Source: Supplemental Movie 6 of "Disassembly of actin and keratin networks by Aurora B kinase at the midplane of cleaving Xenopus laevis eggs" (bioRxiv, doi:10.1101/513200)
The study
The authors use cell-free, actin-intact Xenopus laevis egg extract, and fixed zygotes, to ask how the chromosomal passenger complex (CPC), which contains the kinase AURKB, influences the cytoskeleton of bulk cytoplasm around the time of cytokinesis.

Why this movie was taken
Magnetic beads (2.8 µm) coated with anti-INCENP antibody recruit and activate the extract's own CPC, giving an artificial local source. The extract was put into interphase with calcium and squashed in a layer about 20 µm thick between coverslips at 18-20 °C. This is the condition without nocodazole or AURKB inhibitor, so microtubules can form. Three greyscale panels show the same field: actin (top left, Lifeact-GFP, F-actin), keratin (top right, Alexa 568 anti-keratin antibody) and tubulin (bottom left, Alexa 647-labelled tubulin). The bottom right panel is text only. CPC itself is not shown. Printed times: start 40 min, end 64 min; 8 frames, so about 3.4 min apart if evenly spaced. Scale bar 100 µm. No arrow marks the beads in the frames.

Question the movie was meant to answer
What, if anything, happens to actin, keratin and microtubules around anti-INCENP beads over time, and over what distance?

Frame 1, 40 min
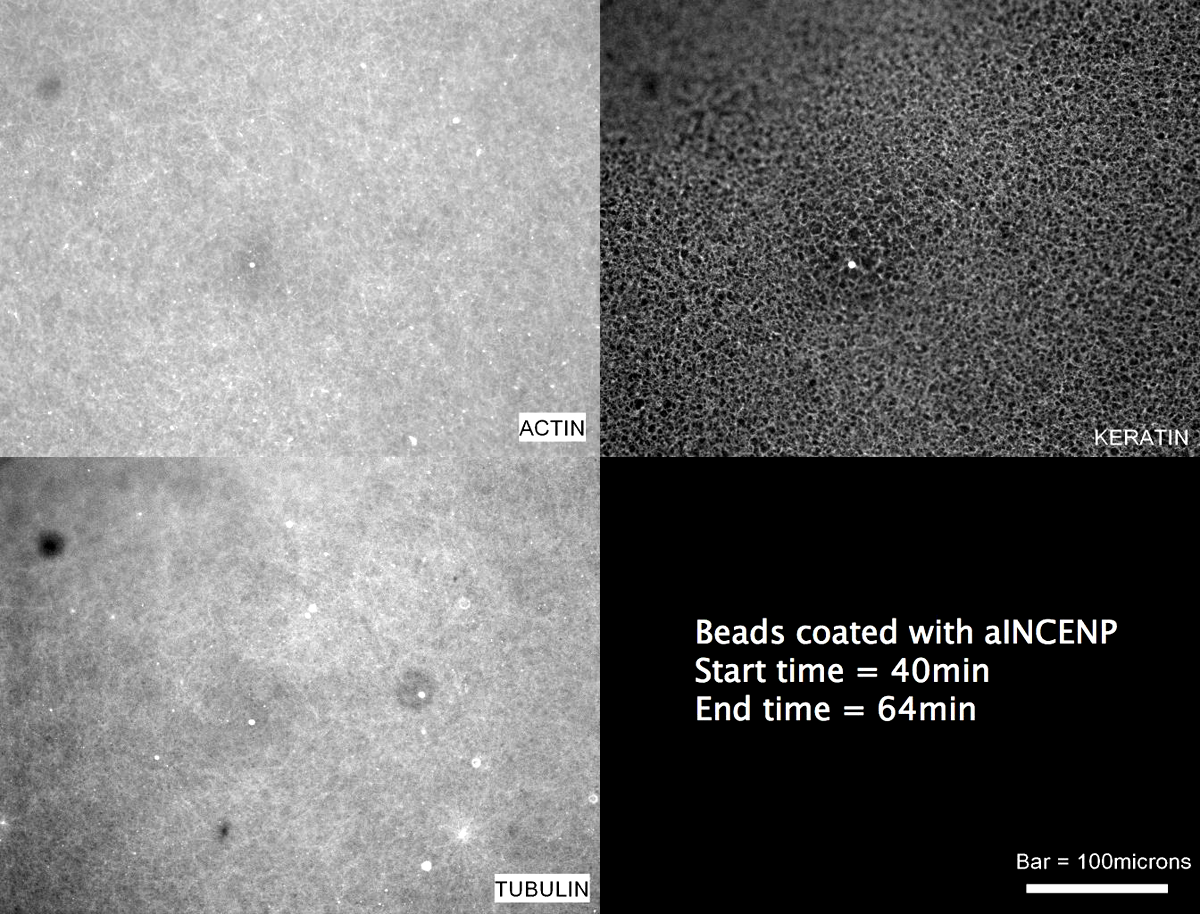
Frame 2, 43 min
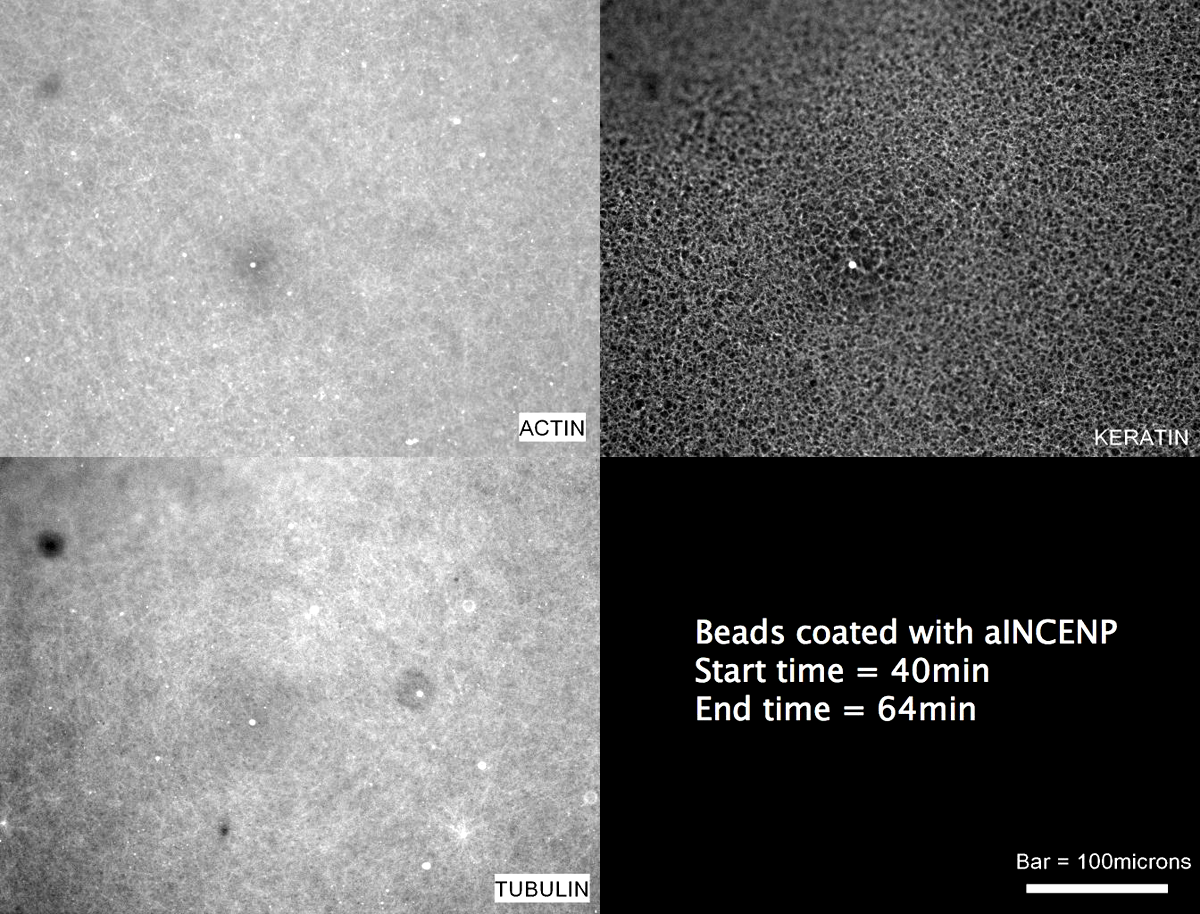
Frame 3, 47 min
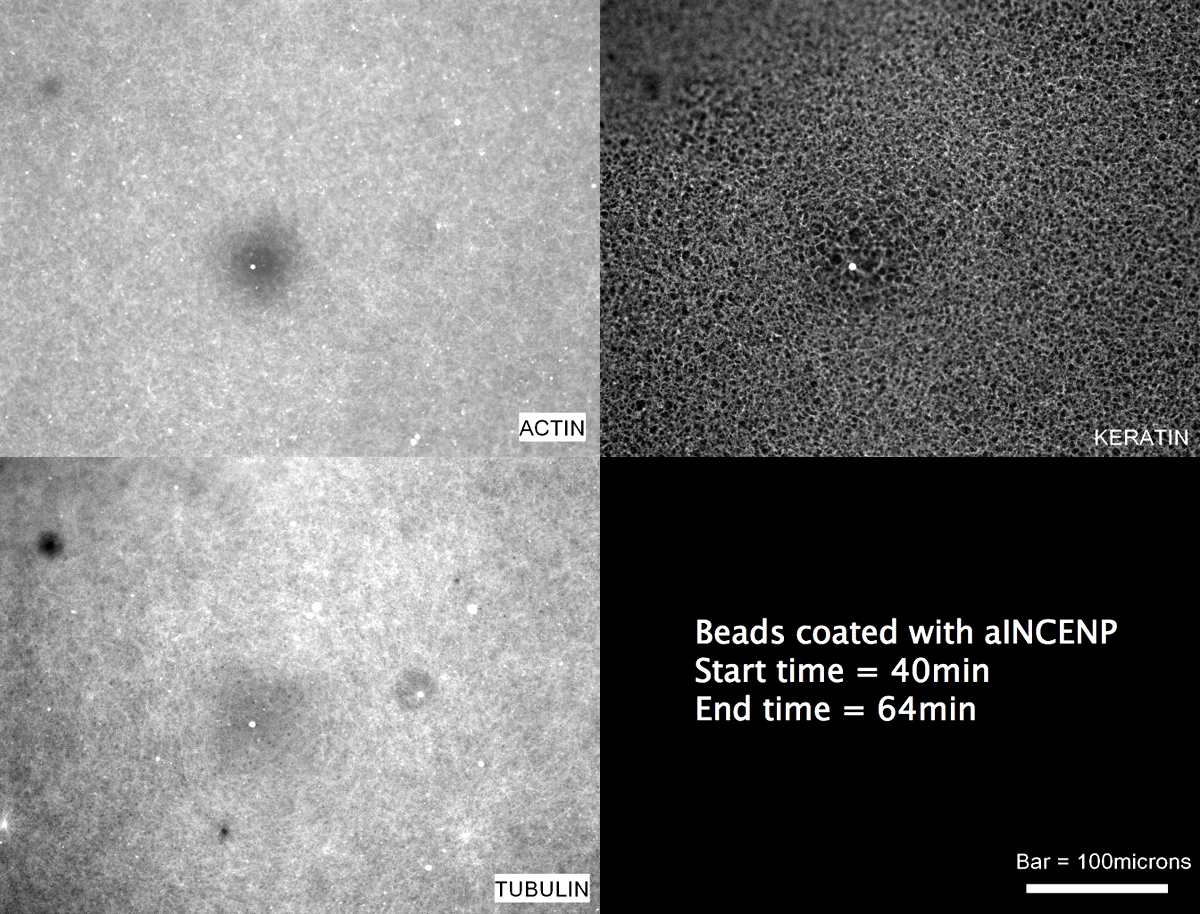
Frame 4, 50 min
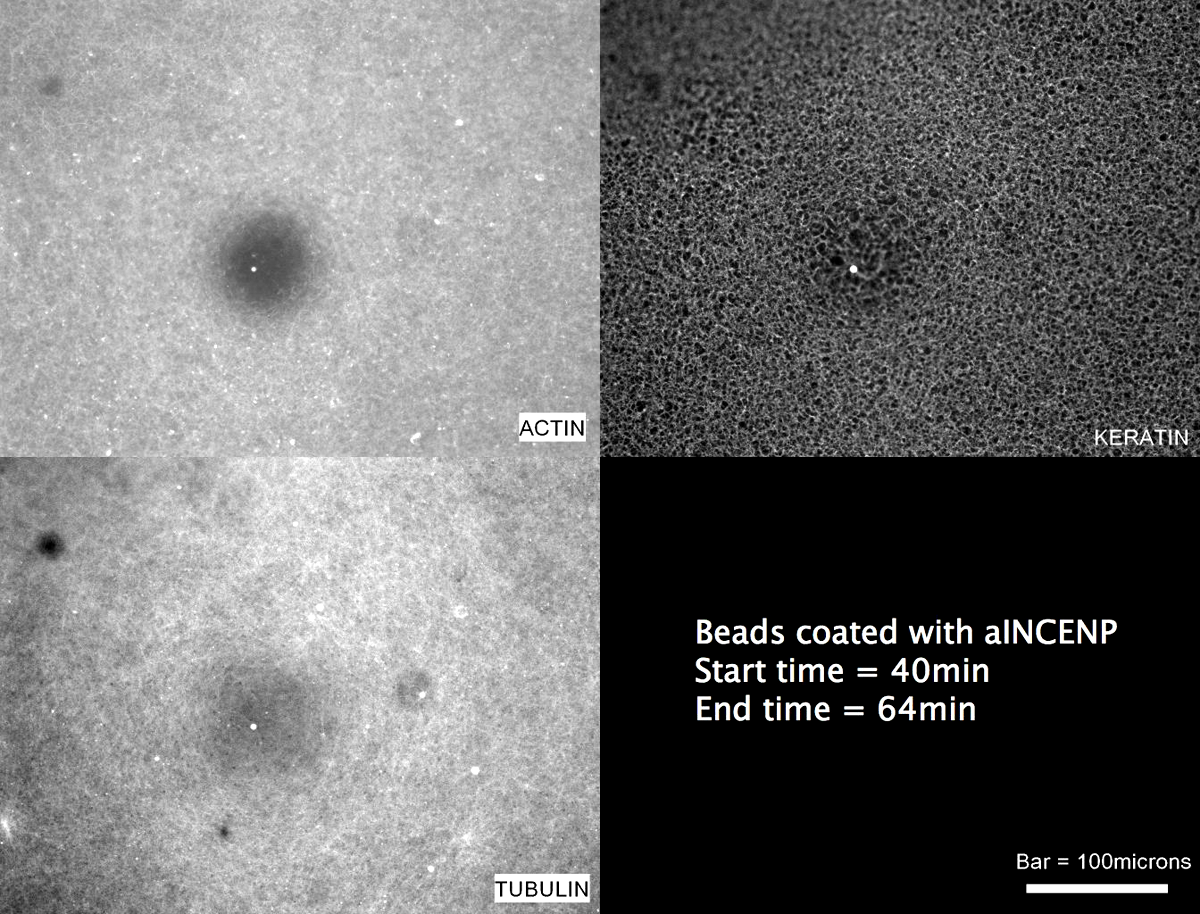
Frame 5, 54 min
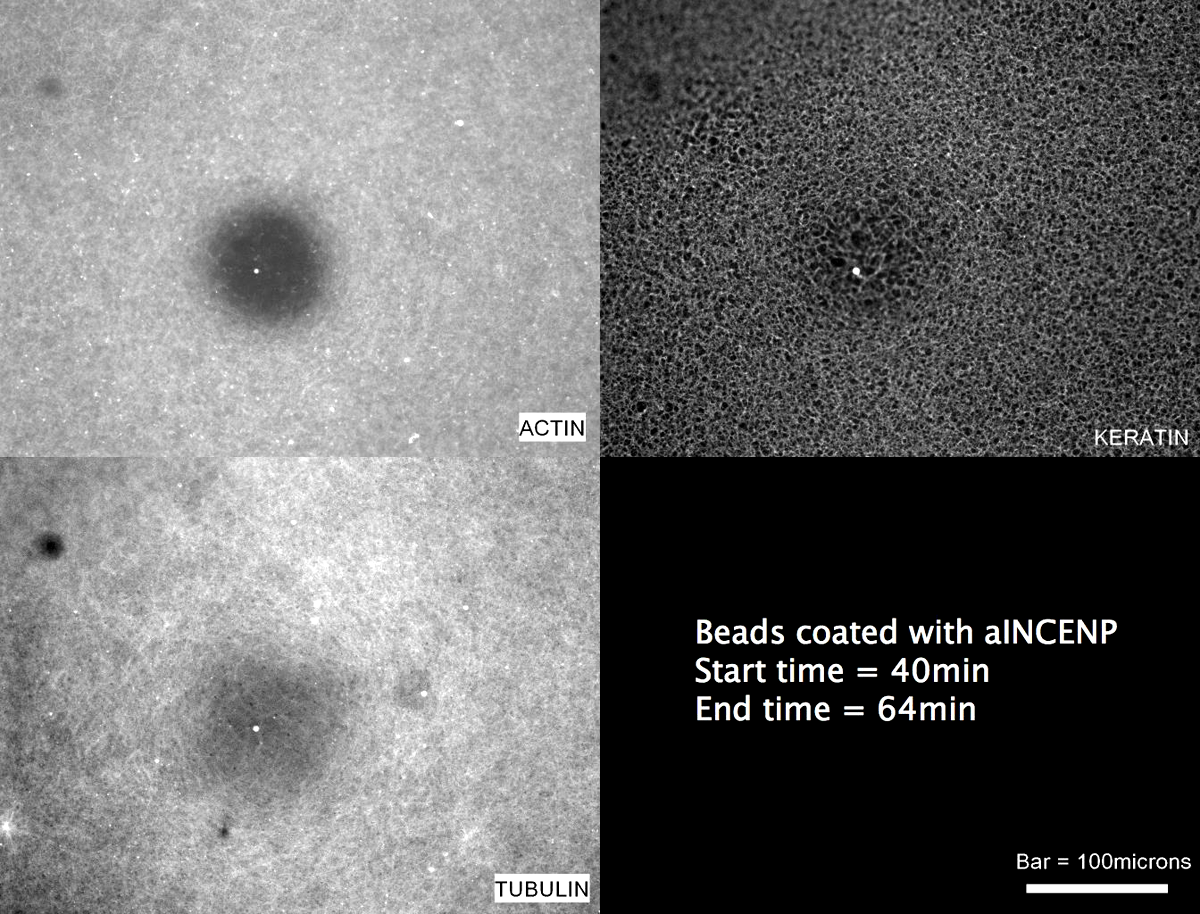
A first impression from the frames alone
Actin and microtubule loss starts abruptly after a long lag, suggesting a delayed ignition. Seen: at 40-43 min F-actin is only faintly thinned and microtubules look nearly normal. By 47 min both are clearly depleted around the bead, while keratin density changes little in that interval. Inference: a source that had been active since 0 min and spread by diffusion should have produced a broad zone well before 40 min. The late onset suggests a threshold: CPC accumulating on the bead until AURKB activates itself, a counteracting phosphatase being overcome, or a global cell-cycle change that licenses the response. Plotting the rough radii in the notes as radius squared gives a near-straight line from about 50 min that extrapolates to an origin near 43-44 min rather than 0 min. That estimate is weak given the soft edge and few points.

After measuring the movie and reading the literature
Late ignition of cytoskeleton loss around Aurora-B beads
Around one bead that concentrates the cell-division kinase Aurora B, actin and microtubules were only weakly thinned until about 43 minutes and then cleared in a fast-growing disc; the source paper itself states a delay of more than 40 minutes and proposes that it reflects the slow appearance of microtubules that amplify the kinase.

Limits first: this is one bead in one movie, with no CPC channel and nothing filmed before 40 min. The lag's length and its cause cannot be tested here.

The chromosomal passenger complex (CPC) carries Aurora B, which can activate itself. Here a bead gathers CPC in interphase frog-egg extract. The first reader saw actin and microtubule loss begin abruptly after a long lag.

The change of pace is real. Near the bead, F-actin relative to background is 0.86 at 40 min and 0.80 at 43, then 0.60 at 47 and 0.46 at 50. The 43-47 min drop exceeds 100 of 100 random discs in actin and in tubulin, and the speed-up survives all nine measurement choices: the deficit doubles every 2.3-3.5 min at 43-50 min, against 3.7-11.5 min before. No repeated frames or focus jump explains it.

Three measurements go against the reader. At 40 min all three networks are already below every random disc, tubulin included. Actin is already declining at 40-43 min. Keratin also takes a small but significant step at 43-47 min. So this is acceleration of an existing weak zone, not a start from nothing. The origin near 43-44 min depends on choosing radius squared; a constant-speed law gives 31-40 min. Neither is near 0, but a kinase opposed by phosphatase makes a bounded gradient, so a small early zone does not prove an inactive source.

A cell-cycle licence is unlikely. In Movie 1A actin falls at the one aster vertex measured by about 15 min, with similar early boundaries in Movie 1C and Fig 2. These are other preparations, so the test is indirect.

The paper settles most of the rest. It says large spreading zones 'only initiated around anti-INCENP beads after incubation of squashes for >40min', and proposes that spontaneous microtubules accrete as CPC-coated bundles and amplify CPC (loop drawn in Fig 6A). Without microtubules the zone stays about 20 µm; barasertib gives 0/31 clearing beads against 17/17; CPC-coated bundles fill the zones (Fig 4H). In this movie, microtubule texture far from the bead begins to rise at 43-47 min in 3 of 3 regions, which fits but may partly reflect display scaling. The reader named auto-activation but missed the microtubule requirement. Slow loading with a non-linear response is not excluded.

Left unprinted is only a growth curve for one bead. Nearest other work, Aurora B bistability (PMC4798973), concerns chromatin and purified proteins. Overall: partly confirmed, already reported and explained by the authors, low novelty. Filming labelled CPC around many beads from 0 min would test it.

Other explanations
1. Bead-local AURKB-phosphatase threshold without microtubules: about 0.13. For: bistability in vitro (PMC4798973). Against: nocodazole zones constant in size. May combine with the favoured view.
2. Slow CPC loading with a non-linear actin response and no threshold: about 0.12. For: actin already declining at 40-43 min. Not excluded without a CPC channel.
3. Global cell-cycle licence: about 0.08. Against: Movie 1A, 1 of 1 aster vertex measured, CPC appears and actin falls to 0.55 of local level by about 15 min (assumes even spacing of 8-48 min); Movie 1C, the zoom of the same reaction, shows actin loss following CPC; Fig 2A,B show CPC and keratin loss at boundaries by 18-36 min. Different preparations, so indirect. The synchrony test across beads cannot be run with one bead.
4. Focus, display or squash artefact: about 0.02; against, checks.
A source opposed by phosphatase gives a bounded gradient, so a small zone at 40 min does not prove the source was off.

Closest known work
Nearest: the source preprint 10.1101/513200 (opened): same system, same delay, same proposed amplification. Left as new: only a growth curve for one bead.
PMC4798973 (opened at passages): Aurora B-phosphatase bistability, threshold, and constant-speed spreading along chromatin. Same kinase logic; chromatin and purified proteins, not bead-triggered cytoplasmic clearing.
PMC12516129 (opened at passages): microtubule-depleted regions at about 34 min in extract without beads, needing AURKB and MKLP2; similar timing, different trigger.
PMC13640693 (opened at passages): AURKB clearing at the midplane in cycling extract; no anti-INCENP bead onset in passages returned.
PMC5207775 (search result only): explosive transition in aster growth; not CPC.

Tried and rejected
- Dating onset by radius fits: model-dependent, 31-40 or 41-46 min.
- 'Tubulin normal at 40 min' (my first reading, about 2 SD): withdrawn; the like-for-like test puts it below 100/100 random discs.
- 'Keratin unchanged at 43-47 min': only approximately; small step outside 100/100 random discs.
- A single doubling time of 2.6 min: replaced by 2.3-3.5 min over 9 measurement choices.
- The disc/ring ratio after 50 min: not usable for core depth, since the zone overtakes the ring.
- Mean tubulin intensity as density: confounded by illumination and scaling.
- Raw green level in 1A/2A: falls in both over time, so only the local ratio was used.
- A repeat in another bead movie: none exists.

